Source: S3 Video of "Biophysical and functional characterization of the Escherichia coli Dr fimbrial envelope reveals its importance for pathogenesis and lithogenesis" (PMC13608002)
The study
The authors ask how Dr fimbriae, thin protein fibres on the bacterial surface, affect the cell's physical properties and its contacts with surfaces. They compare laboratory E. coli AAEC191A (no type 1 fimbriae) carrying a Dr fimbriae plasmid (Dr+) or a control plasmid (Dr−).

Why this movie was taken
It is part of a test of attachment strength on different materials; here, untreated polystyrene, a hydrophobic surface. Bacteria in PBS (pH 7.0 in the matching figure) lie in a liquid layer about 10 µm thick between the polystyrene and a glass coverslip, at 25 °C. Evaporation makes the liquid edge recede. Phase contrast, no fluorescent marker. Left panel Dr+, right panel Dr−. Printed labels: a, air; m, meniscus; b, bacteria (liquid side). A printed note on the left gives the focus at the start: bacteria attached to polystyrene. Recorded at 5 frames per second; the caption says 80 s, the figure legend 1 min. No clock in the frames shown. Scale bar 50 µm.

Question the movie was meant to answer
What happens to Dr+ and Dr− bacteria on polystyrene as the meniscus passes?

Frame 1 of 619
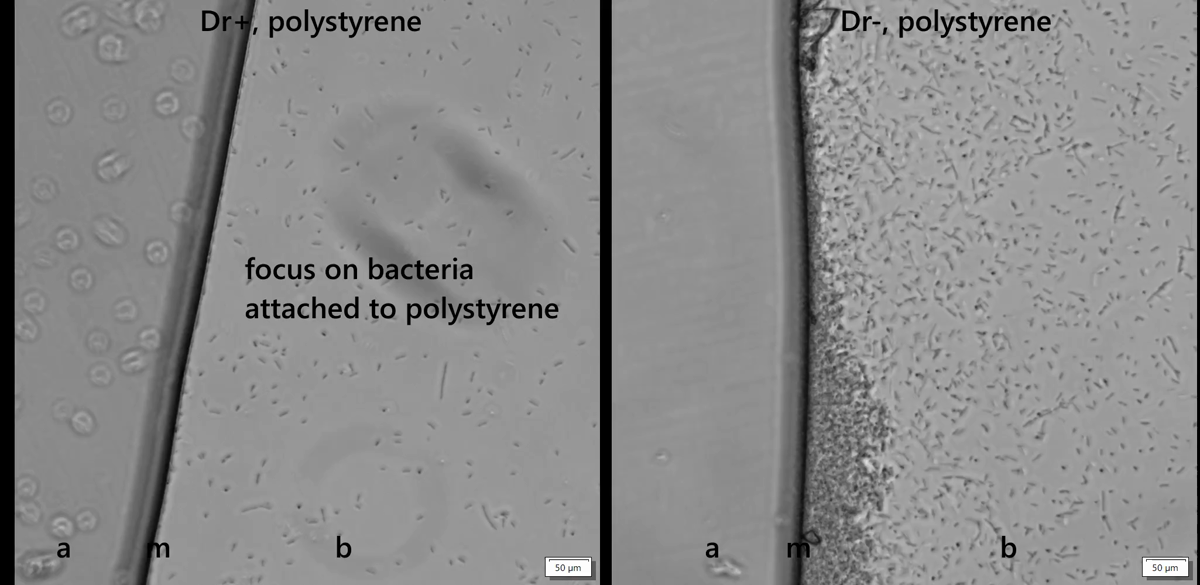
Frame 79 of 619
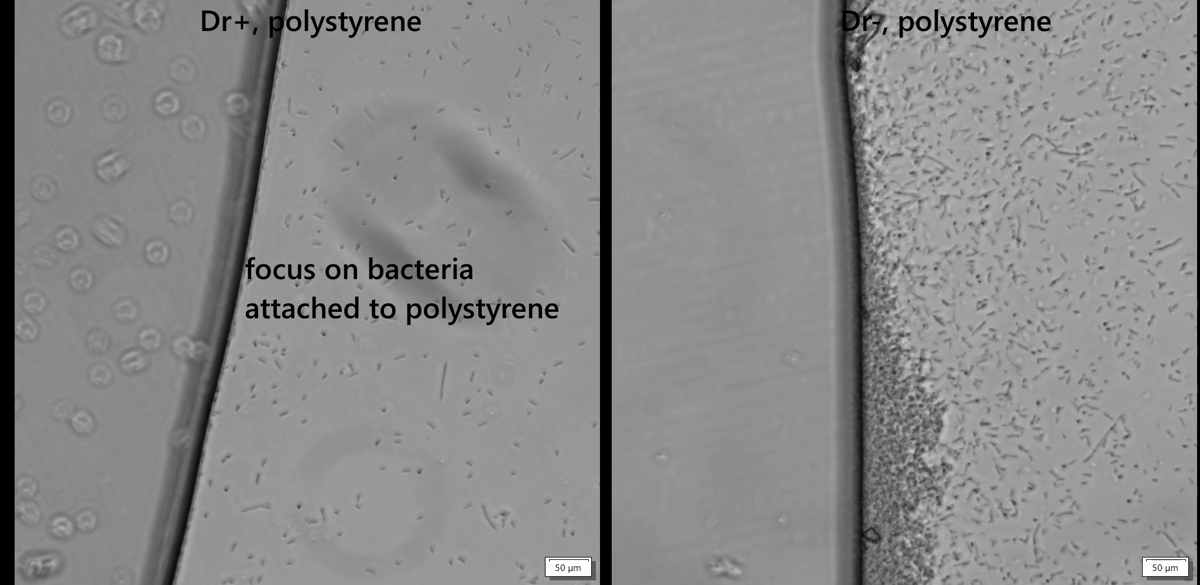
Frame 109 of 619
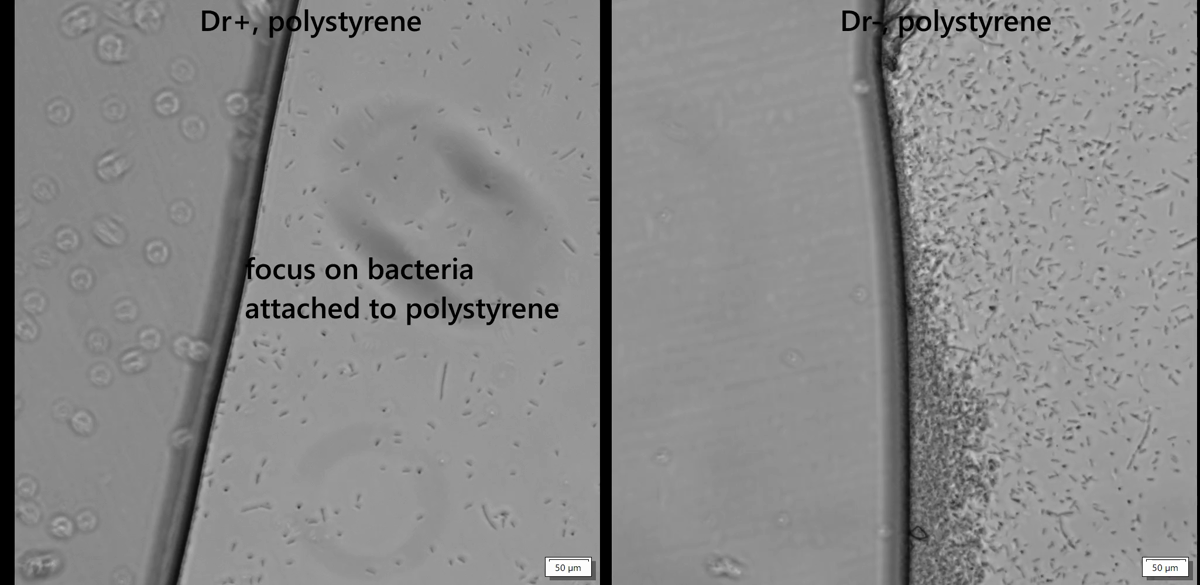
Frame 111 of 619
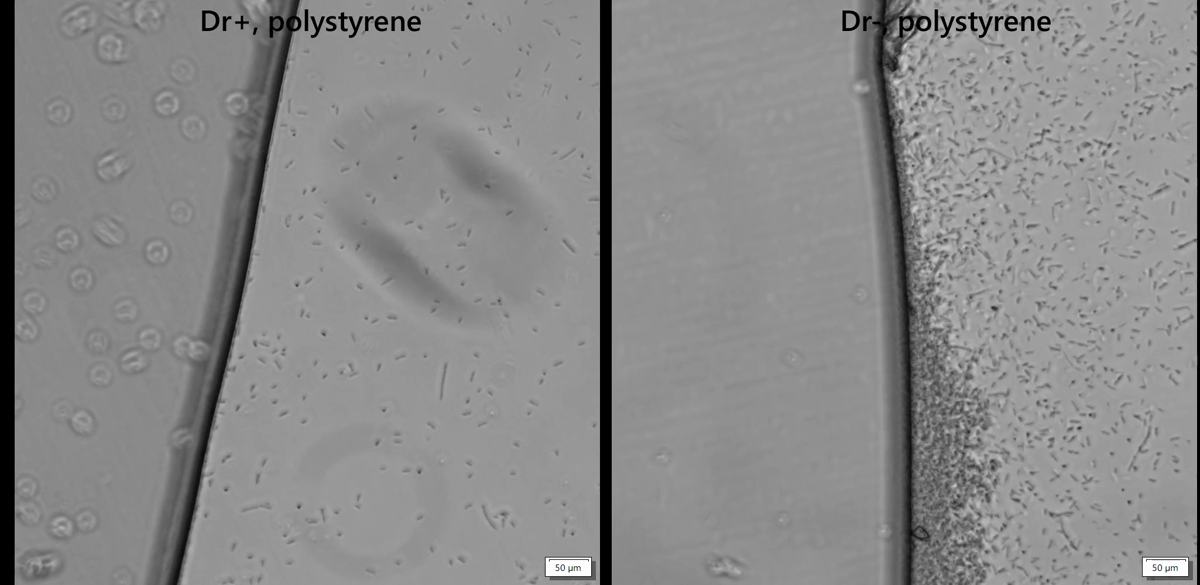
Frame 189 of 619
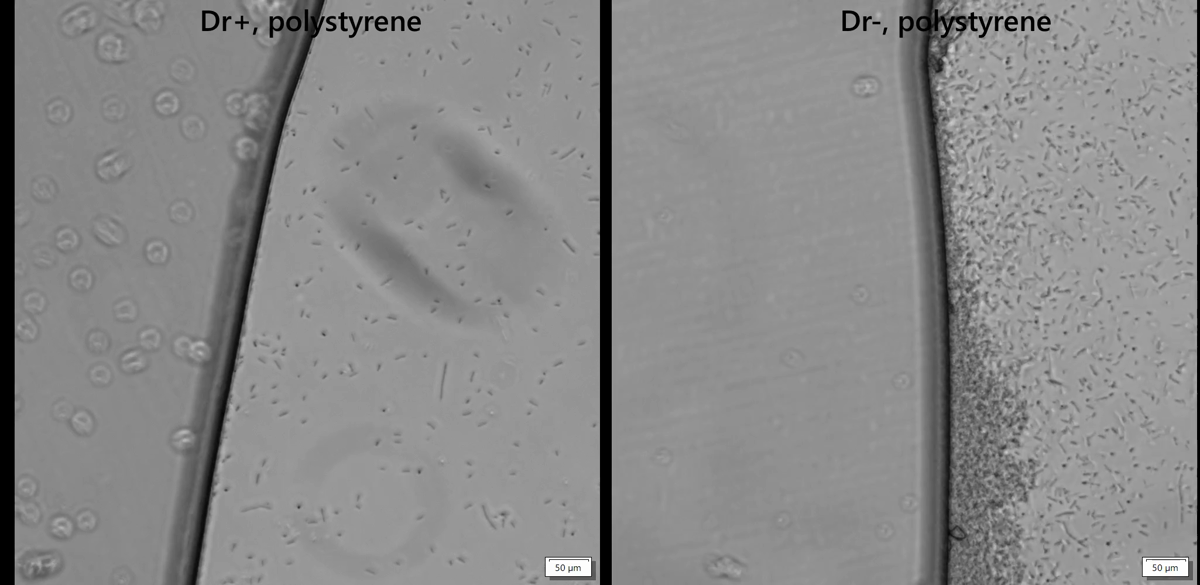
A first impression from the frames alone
Dr+ cells hold still on polystyrene under PBS but are missing after the edge passes, while bodies on glass stay. Seen: sharp Dr+ cells keep position and orientation in PBS during frames 1-239. No sharp cell stands on the dried strip while focus is on the plastic. After refocusing (frames 282-311) the ringed bodies behind the edge sharpen at unchanged places, and the printed label puts them on glass. Inference: on hydrophobic plastic the fimbriae give a contact that stops drift but yields to capillary pull, and the same culture grips glass more firmly. Holding still in liquid and resisting a meniscus seem to be separate properties.

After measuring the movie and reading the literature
Drying edge strips bacteria from plastic onto glass
Bacteria with Dr fimbriae sit still on wet plastic, but no clear survivor is seen there once the drying liquid edge has passed, and most of the bodies then seen on the facing glass were not in those places before.

Limits first. Nobody refocused on the dried plastic, the plates were not swapped, and no cell can be followed through the dark meniscus band. There is one polystyrene movie.

Within those limits the observation holds. Dr-fimbriated bacteria on wet polystyrene do not move: 164 of 167 are within 2 px after 126 frames. Dr- cells in the same movie do not hold position: 14% of 303 match after 120 frames, chance about 5%. Behind the edge, with focus still on polystyrene, about 86 cells would be expected at the wet-side density. Of 34 objects found, one passes a lenient sharpness test; at three frames and two thresholds it is the only one, and it comes into focus with the glass-side bodies. So no clear survivor is seen. Hidden survivors are unlikely, because glass-side cells and glass bodies change plane between liquid and air as expected if the glass is viewed through the gap (optics inferred).

The interpretation needs correcting. Most bodies on glass were not cells that had been holding there. After refocusing, 5 of 24 bodies lie near a glass-side cell seen beforehand; across thresholds it is 5 to 7 of 23 or 24, usually but not always above chance. Bodies emerge at the trailing line of the meniscus. The simplest reading is that the edge strips cells from plastic and lays them on glass. Against a full account, 85 detections beforehand gave only 24 bodies; clumping may explain this, but I did not show that numbers balance. Suspended cells could contribute.

A firmer grip on glass therefore does not follow from this panel. S2 supports it: 26-35 of 68-69 Dr+ detections have a body within 8 px after the edge, chance 6-8. This is below the paper's 67%, but my detections mix two surfaces.

The paper already reports essentially complete detachment from polystyrene, transport within the meniscus and adhesion to the upper glass, citing this video, and discusses static attachment against capillary loss. Its supplement models the force. Fig 6 could not be opened; S13 Fig and S1 File show nothing on this assay. The nearest independent paper, PMC5460265, shows a receding contact line scraping and piling up P. aeruginosa, without a facing plate.

The finding is real and is the movie's stated result. The one leftover, that cells already on glass may survive in place, depends on threshold (7 of 10 to 9 of 35) and is a weak lead.

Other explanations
(1) Focus artefact: cells remain on dry polystyrene unseen. About 4%. Against: polystyrene was the focal plane and wet cells beside the edge were sharp; glass-side cells and bodies shift plane between liquid and air as expected if glass is viewed through the gap, so the near polystyrene plane should not shift (optics inferred); the sweep shows no second dry population. For: no refocus on dried polystyrene.
(2) Most bodies were already attached to glass. About 7%. Against: 5-7 of 23-24 match a mid-focus cell. For: the match exceeds chance at most thresholds, and at loose thresholds up to 52 mid-focus detections exist, though these include defocused polystyrene cells (inference).
(3) Bodies come from suspended cells, not polystyrene. About 12%. For: no cell was followed and numbers do not balance. Against: few free Dr+ cells seen in the liquid.
(4) Plate position rather than material decides. About 15% as a contributor; swap not filmed. For: S2 also shows out-of-focus bodies behind the edge. Against: many Dr+ cells on glass stay near place.
(5) Dr+ cells only settled, not attached. About 3%. Dr- cells do not hold position.

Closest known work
PMC13608002 (source, opened): same result and same explanation, including transfer to glass. It gives no body-by-body position matching in the text read.
PMC5460265 (opened): nearest independent paper. P. aeruginosa on hydrophobic patches on glass; after an air bubble, a receding contact line dislodges individual cells by capillary force and carries them outward until they pile into levees; young biofilms are swept away, old ones resist, and flow alone did not rearrange them. Same: capillary scraping, transport and redeposition. Different: another species, matrix rather than fimbriae, redeposition on the same surface rather than a facing plate. It cites Gomez-Suarez 2001 on bacterial detachment by air-liquid interfaces, which I did not open.
PMC8582251 and PMC5658432 (not opened): particle detachment theory and particle drying.
Left as new: only the position matching, a detail.

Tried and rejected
Narrow fully dry strip, frames 1-265: too few cells, mixed with rings and label; replaced by density comparison and by frame 113. One-to-one matching of polystyrene cells to bodies within 5 px: 0 of 24, within chance, so it neither proves nor excludes short transfers. Number balance: fails to show conservation. Reverse matching of glass-side cells: threshold-dependent, so the earlier 7 of 11 is not a firm rate. S2 retention: 26-35 of 68-69 within 8 px, lower than the paper's 67%; my detections mix both surfaces and cells can shift, so I do not dispute the figure. Label removal changes the focus metric. Frame 619 black in the crop viewed. Dr- air side: about 20 small bodies, never refocused, plane unknown, so complete Dr- removal was not verified.

